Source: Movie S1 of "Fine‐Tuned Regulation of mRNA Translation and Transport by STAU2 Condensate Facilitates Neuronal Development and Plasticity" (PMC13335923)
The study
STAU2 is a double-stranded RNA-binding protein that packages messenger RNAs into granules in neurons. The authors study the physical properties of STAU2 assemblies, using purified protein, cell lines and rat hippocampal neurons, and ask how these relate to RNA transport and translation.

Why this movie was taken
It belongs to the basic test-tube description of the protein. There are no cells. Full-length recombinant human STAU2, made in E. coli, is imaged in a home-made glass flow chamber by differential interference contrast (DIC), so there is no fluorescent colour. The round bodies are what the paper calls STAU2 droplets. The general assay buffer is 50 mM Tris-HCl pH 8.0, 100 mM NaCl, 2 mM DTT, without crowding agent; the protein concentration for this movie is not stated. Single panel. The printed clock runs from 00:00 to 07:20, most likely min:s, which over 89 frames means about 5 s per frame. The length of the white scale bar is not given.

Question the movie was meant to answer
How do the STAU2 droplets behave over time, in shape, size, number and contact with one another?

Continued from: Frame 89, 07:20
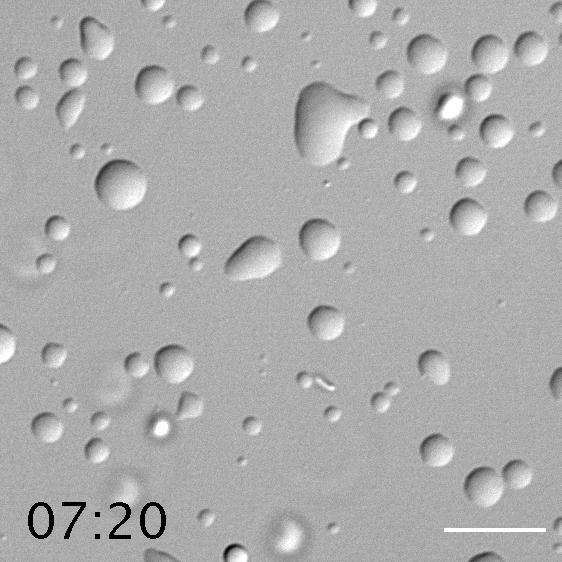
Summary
Purified STAU2 forms a dense protein phase in buffer, probably through weak multivalent contacts between its molecules, although carried-over RNA can't be excluded. Droplets are already present at 00:00. Suspended ones keep reaching the glass, where they stick, widen by roughly 10 to 25% over about two minutes, lose contrast and then hold their width. Such spreading on glass is known for other protein droplets of low surface tension (PMC10586374).

STAU2 flows when interfaces join. The first clear fusion, at the left, smooths by 00:25 and approaches a circle by about 01:45, as expected when surface tension pulls against viscosity. Other contacts wait: the large pair touches from about 00:15, but its boundary only opens between 00:55 and 01:15, and its side neighbour joins at about 03:40 to 04:00, some 75 to 95 s after coming alongside. Fusion continues to 07:15.

Many later mergers smooth their necks without becoming round. The large body was a capsule and the central one a pear before 04:00, and both remain irregular at 07:20; the large body's length hardly changes from first contact to the end. The adherent rod also broadens into a spindle without much shortening. Adhesion to glass probably holds their edges, so surface behaviour and bulk flow together set the final shapes.

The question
The movie answers this partly. The qualitative behaviour is clear: STAU2 droplets start mostly round, settle, wet, touch and fuse (00:10 to 00:55, 01:10, 02:15, 03:55, 04:30, 07:15). Adherent droplets grow mainly by fusion, and they widen by spreading. Far more lie on the glass at 07:20 than at the start: in-focus outlines go from about 37 to about 70, and their share of the field from about 7% to 16%. This mostly reflects arrivals outpacing mergers, so it doesn't show new condensation. Contact often precedes fusion by tens of seconds or more, and some neighbours never merge, such as the narrow-gap pair at the lower right. Viscosity, surface tension and internal mobility can't be measured here: the scale length is missing, heights are ambiguous, and glass affects relaxation.

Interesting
1. The early left-hand merger rounds almost fully, whereas several later ones stay irregular. Glass pinning is the likelier cause, because their ends stay fixed while their necks keep filling, but stiffening with age is possible; I am moderately confident. Fusing droplets of known age with optical tweezers, using passivated glass and measuring FRAP, would separate the two.

2. STAU2 droplets often rest side by side before fusing, sometimes joining after they spread, while a few tiny arrivals seem to be absorbed within 10 to 20 s. A draining buffer film or a charged interfacial layer could delay the others. The delay is well supported, its cause is not, and some contacts may be overlaps at different heights. Confocal z-stacks across a range of salt concentrations, with and without RNA, would test this.

3. Many tiny adherent droplets persist for seven minutes beside larger ones without obvious shrinkage. Exchange through the dilute phase may be too slow for visible ripening, or adhesion may flatten the droplets and stabilise them. I am fairly sure they persist but unsure why. Volume tracking over hours and exchange of labelled protein between droplets would help.

